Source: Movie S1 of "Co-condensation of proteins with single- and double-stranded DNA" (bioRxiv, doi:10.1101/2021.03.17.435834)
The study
The authors use optical tweezers combined with scanning confocal fluorescence microscopy to hold single lambda phage DNA molecules, expose them to the purified nucleic-acid-binding protein FUS in a microfluidic flow chamber, and watch the protein while controlling DNA extension. It is a cell-free experiment.

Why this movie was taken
It is part of the basic description of FUS on DNA in different structural states. One DNA molecule is tethered horizontally between two polystyrene beads (about 4 µm across, usable as a scale) in a channel with 100 nM FUS-EGFP. The bead distance is increased continuously beyond the DNA contour length (about 16.5 µm). Such overstretching progressively converts double-stranded into single-stranded DNA, by peeling from free strand ends and nicks. The single grey channel shows FUS-EGFP fluorescence (brighter means more protein); the DNA itself is not labelled. Single panel; printed clock 0 to 89 s, 90 frames, about 1 s apart.

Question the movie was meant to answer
How is FUS distributed along the DNA, and does this distribution change as the molecule is extended?

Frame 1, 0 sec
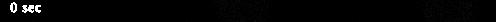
A single lambda phage DNA duplex, about 48,500 base pairs, is held by its ends between two beads, ready to meet 100 nM FUS-EGFP. FUS is a mostly nuclear RNA- and DNA-binding protein. Its folded RRM and zinc finger, together with its arginine/glycine-rich regions, contact nucleic acid, while its disordered low-complexity N-terminus lets FUS molecules stick to one another. In other work it forms condensates and gathers at DNA damage sites. With no cell around it, any pattern here must come from FUS, DNA and tension alone.

Pulling the beads apart first straightens the duplex, then, beyond about 16.5 µm, converts it to single strands from ends and nicks. The experiment therefore offers FUS both substrates on one molecule, and asks which it occupies and whether it stays spread out or gathers.

At the start no FUS signal is detectable anywhere: the stretch where the DNA should lie and the solution around it are equally black, and only a very faint haze marks the two beads. A bath of EGFP-tagged protein should itself glow, so the tether has probably not yet reached the protein, or excitation is off. The darkness therefore says nothing about binding. Using the beads as a scale, the gap is roughly 15 to 16 µm, so the DNA is probably already near its contour length but still double-stranded.

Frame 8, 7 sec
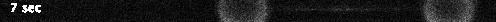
FUS-EGFP now appears on the duplex as a faint, uneven thread, clearest mid-molecule and fading toward the beads. The facing bead surfaces sit about 15 to 16 µm apart, more than nine tenths of the contour length, so FUS is binding nearly straight double-stranded DNA under a tension of probably no more than a few piconewtons. The coating looks sparse and shows no dominant cluster, which fits weak, probably rapidly exchanging contacts. The mid-molecule bias is too close to the noise to interpret.

FUS also adsorbs to the polystyrene, outlining both bead rims. Solution, beads and DNA stay dark until about 5 s, then brighten together, line by line, through the 6 s scan. This shared, gradual onset points to the tethered molecule entering the protein channel, although a change in excitation is not excluded. Either way, it cannot be read as a binding rate.

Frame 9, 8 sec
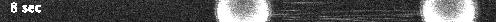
FUS-EGFP now coats a duplex that is still moving sideways. In place of the single faint thread, several short, near-horizontal streaks lie at different heights between the beads, spread over about 1.6 µm, most of the imaged strip. The bead gap has barely changed, at about 15 to 16 µm, so the DNA remains double-stranded. A tether this close to its contour length should wander by only about 0.1 µm thermally, but it has enough slack to bow by more than a micrometre if pushed. Successive scan lines probably catch one molecule displaced by flow or by movement between channels; a second tether is also possible.

The solution and both bead coats brighten along with the DNA, and the bead rims now saturate. This probably reflects fuller entry into the 100 nM protein channel, or a change in excitation or display, so the stronger DNA signal cannot be credited to FUS loading alone. No compact cluster stands out, but motion blurs the distribution too much to call it uniform, and further weakens any mid-molecule bias seen at 7 s.

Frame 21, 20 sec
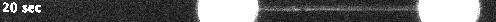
Extension has begun, and the FUS-coated duplex has been pulled to about its contour length. From about 11 s one bead retreats steadily at roughly 0.16 µm per second, opening the gap by about 1.3 µm to some 16.5 to 17 µm. At this length tension in bare duplex rises steeply toward the overstretching force, about 65 pN in other work (PMC11724298), so the DNA is probably at the threshold of strand conversion.

FUS-EGFP traces one narrow line from bead to bead, faintly grainy and somewhat stronger toward the moving bead, with no compact cluster. This fits many weak contacts spread along the duplex. A slight dip has appeared in the coat nearer the moving bead at about 19 to 20 s. It is still hardly deeper than the grain, but could be the first opening at a nick. The line keeps the same width from 10 s, yet its total signal rises by roughly 40% while the solution stays steady, so more FUS has probably bound, although better focus could add to it.

The scattered streaks had already merged into one line by 9 s, before stretching, so the spread at 8 s was probably flow or handling motion.

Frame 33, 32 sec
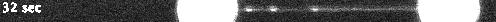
FUS-EGFP stops coating the molecule evenly and condenses into three compact puncta, probably because overstretching peels off single strands. The faint break in the thread persists through 22 to 24 s. From about 26 s, puncta form and brighten within seconds. One emerges at the retreating bead, stays behind while the bead moves on until about 28 s, opening a short dim spacer, and then rides with it. This suggests brief inward peeling from a strand end near that bead. Two others move apart from the break, one following that bead and one going against it.

The dim stretch between this diverging pair lengthens about 2.3 times as fast as the bead retreats, and all dim tether together gains about 1.6 times what the evenly coated segments lose. That is expected if duplex converts to tensed single strand, about 1.7 times longer. A nick there, with two outward-moving peeling fronts, fits well. Each punctum is probably slack peeled strand gathered with FUS, whereas the tensed strand carries a thinner coat, roughly 60% as bright as duplex. Since the strand is also stretched 1.7-fold, FUS per nucleotide there may be little changed. The far half keeps its even coating, so it is probably still duplex.

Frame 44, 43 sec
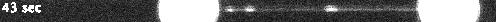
FUS-EGFP keeps building up at the advancing edges of the duplex, as expected if peeling strands supply it with slack single-stranded DNA. The dim stretch between the diverging puncta nearly doubles in length, while the coated segments beyond them shorten. Each unit of duplex lost yields about 1.8 units of dim tether, close to the 1.7-fold conversion expected.

The two fronts are unequal. The one facing the stationary bead consumes nearly three times more duplex, and its punctum doubles in signal to become the brightest and most elongated. The punctum riding with the moving bead keeps its place and gains nothing, so peeling from the end it probably marks has paused. Growth where peeling is greatest supports FUS gathering on relaxed peeled strand, although sweeping FUS off the duplex could contribute.

The larger front nearly pauses from 34 to 38 s, then advances quickly to about 42 s. Stick-slip peeling past GC-rich sequence is plausible. The dim stretch keeps about two thirds of the duplex's signal per unit length, so the tensed single strand is evenly coated, and the drop is about what thinning by a 1.7-fold longer tether would give.

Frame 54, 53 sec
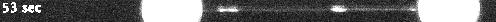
FUS-EGFP now marks peeling at more places, as a stalled cluster becomes a moving front again. Until about 48 s, the punctum nearest the retreating bead rides along at a fixed distance. It then stays put while the bead moves on, so its dim spacer to the bead roughly doubles by 53 s. This suggests that the strand end it marks has resumed peeling inward. The facing front continues toward it, so the duplex between them shrinks by almost half and their FUS clusters nearly touch. If these fronts meet, that intervening strand fragment would probably have no pairing left to hold it.

The front facing the stationary bead still advances but slows, so the earlier nearly threefold imbalance has gone. Dim tether again grows about twice as much as duplex is lost, supporting conversion rather than sliding of clusters. A small bright spot also emerges beside the stationary bead from about 50 s, possibly FUS gathering at another newly peeling end. Between the clusters, tensed strand keeps its thin, even coat, while the remaining duplex toward the stationary bead keeps its brighter one.

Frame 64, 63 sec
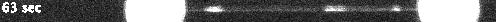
The strand end next to the stationary bead now peels inward, and FUS-EGFP gathers at its front. The small spot seen there at 53 s stays at the bead until 56 s, then travels about 1.4 µm into the evenly coated duplex, leaving dim tether behind. This supports the earlier guess of a peeling end. Its smaller signal than the older clusters fits less released strand, though FUS binding may also lag.

The large front facing it stops advancing, and its cluster lengthens back toward the moving bead while its leading edge stays almost in place. The duplex between them still shrinks by about a quarter and the dim gap behind grows slightly, so this front probably still peels, its advance masked by lengthening tether.

The near-touching pair compacts into one cluster by about 58 s, then mostly follows the retreating bead, as if little duplex remained to convert. Its strand fragment has not visibly left: FUS may hold it on the tether, or a short unresolved duplex may survive.

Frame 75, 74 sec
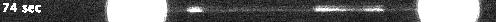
The remaining long duplex is being consumed from both ends, and FUS-EGFP stretches out behind each front. The cluster that began at the stationary bead moves steadily inward, its leading edge by about 2.7 µm and its rear by about 1.7 µm, doubling the dim tether behind it; it lengthens and nearly doubles in signal. The opposing front's leading edge barely moves, but its cluster grows a tail toward the moving bead. The duplex between them shrinks by roughly two thirds, to about 1.6 µm. Dim tether and cluster length together gain about 1.6 times what the duplex loses, which supports peeling at both fronts, including the one that looks stalled.

The lengthening clusters suggest that peeled strand trails along the tensed strand, probably held there by FUS, rather than collapsing into a ball. Drag or slow rearrangement could contribute.

The merged cluster becomes slightly more compact and follows the retreating bead with an almost unchanged spacer and no further gain in signal, so little duplex probably remains there. It still has not detached, which favours FUS holding the peeled fragment, though a short residual duplex remains possible.

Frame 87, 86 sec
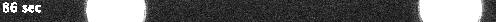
The DNA tether breaks at 81 s, ending the conversion of duplex to single strand. Until 80 s, the front that began at the stationary bead keeps advancing, by about 1 µm, until its FUS-EGFP cluster joins the opposing one. Little resolvable duplex remains between them. The bead gap is then about 26 to 27 µm, some 1.6 times the contour length, as expected for a nearly fully converted molecule. The cluster near the moving bead still follows it with a fixed spacer.

During the 81 s scan the dim tether and all clusters vanish together, and both beads jump outward by roughly 0.2 µm, as expected when tension pulling them inward from their traps is lost. A one-line streak beside the stationary bead, at the moment that bead jumps, is probably the recoiling strand. Bead coats and background persist, so this is not lost illumination. The simultaneous loss supports a single tether. A brief off-axis speck at 82 s, near where the clusters joined, is probably an escaping FUS–DNA fragment. The trap keeps moving the freed bead until about 86 s.

If the meeting fronts peeled opposite strands, losing their last shared duplex would sever the tether, which would explain the timing; strand breakage or a failed bead attachment is also possible. Either way, FUS did not bridge the gap against this tension.

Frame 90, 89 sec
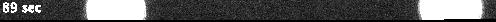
The system does not visibly change: no DNA tether or FUS-EGFP cluster returns between the beads, whose separation also stays constant, so pulling has stopped. The dark last scan lines are only an unfinished scan. The bead coats remain bright, so protein and excitation are still present. DNA remnants could have recoiled against the beads, where the saturated coats would hide them.

With the tether gone, the solution between the beads shows no resolvable FUS assemblies. This suggests that at 100 nM the protein does not form large clusters on its own here, and that the earlier ones needed DNA as a scaffold, although the field is narrow.

Across the movie, FUS coated duplex fairly evenly, gathered strongly at moving peeling fronts, and kept an even but thinner coat on tensed single strand, about two thirds as bright per unit length. Relaxed single-stranded DNA therefore probably promotes FUS condensation, with FUS–FUS contacts a likely but untested contributor. One molecule, without labelled DNA or relaxation after stretching, cannot show whether this is reversible.

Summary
Two traps stretch one DNA molecule in 100 nM FUS-EGFP, which probably offers the protein duplex, tensed single strand and relaxed peeled strand together. FUS signal appears after about 5 s, probably as the tether enters the protein channel. From about 11 s one bead retreats at roughly 0.16 µm per second, and by 20 s FUS coats a tether near its contour length as a slightly grainy line. A faint dip at 19 to 20 s widens, and from 26 s three puncta form. Two move apart and leave a dim stretch; in total, dim tether grows 1.6 to 2 times as much as coated segments are lost, as expected if duplex becomes longer, tensed single strand. The third peels briefly inward from the moving bead, pauses, and resumes at about 48 s. FUS builds up at these fronts, probably on slack peeled strand. Two clusters near the moving bead merge by 58 s. At the stationary bead, a front moves inward from 56 s. Elongated clusters flank the last duplex at 74 s and join by 80 s. At 81 s the tether breaks and all its FUS signal vanishes.

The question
FUS first lies fairly evenly along the duplex (20 s). Once overstretching begins, the distribution changes strongly: bright clusters sit at segment boundaries, the stretches they leave behind keep an even coat about two thirds as bright as duplex, and the remaining duplex keeps its own (32, 43 and 74 s). About half the tether's FUS signal is in clusters at 43 s and at least 70% at 74 s. The movie answers clearly that FUS distribution changes with extension, and partly which DNA state each pattern marks. Unlabelled DNA and no force readout mean strand states are inferred from length changes, which alone cannot exclude some base-paired S-DNA, also about 1.7 times longer (PMC11724298). This molecule broke before relaxation, so it cannot show reversibility; in the same study's repeated-stretch movie (Movie S2), puncta disappear as the beads return and form again on the next stretch. Binding rates and the role of FUS–FUS contacts remain open.

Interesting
1. Tensed single strand is dimmer than duplex only by about the factor its extra length predicts, so FUS per nucleotide of tether may be similar to FUS per base pair, while clusters are several times brighter (43, 74 s). FUS may coat both tensed forms alike, but need flexible strand that can fold back and bring molecules together to condense. The contrast is clear, the mechanism moderately likely; more DNA per length in clusters also contributes. Test: hold pure single-stranded DNA at stepped forces and measure FUS, then relax it.

2. The merged cluster near the moving bead stays attached from 58 to 80 s, although its duplex seems nearly gone, whereas the tether breaks about a second after the other pair joins. A companion molecule (Movie S3) also breaks soon after its last two clusters join. The first pair may peel one strand and the second pair opposite strands. FUS may glue a peeled fragment to the tether, which could matter for holding broken DNA ends. Confidence is low, since short duplex could remain. Test: map nicks, label the DNA, and compare RPA or FUS lacking its low-complexity domain.

3. Clusters at the last fronts lengthen along the tether rather than rounding up (63 to 74 s). FUS with peeled strand may spread along tensed strand, or rearrange slowly. Confidence is moderate. Test: pause the beads, watch the shape relax, and photobleach part of a cluster.

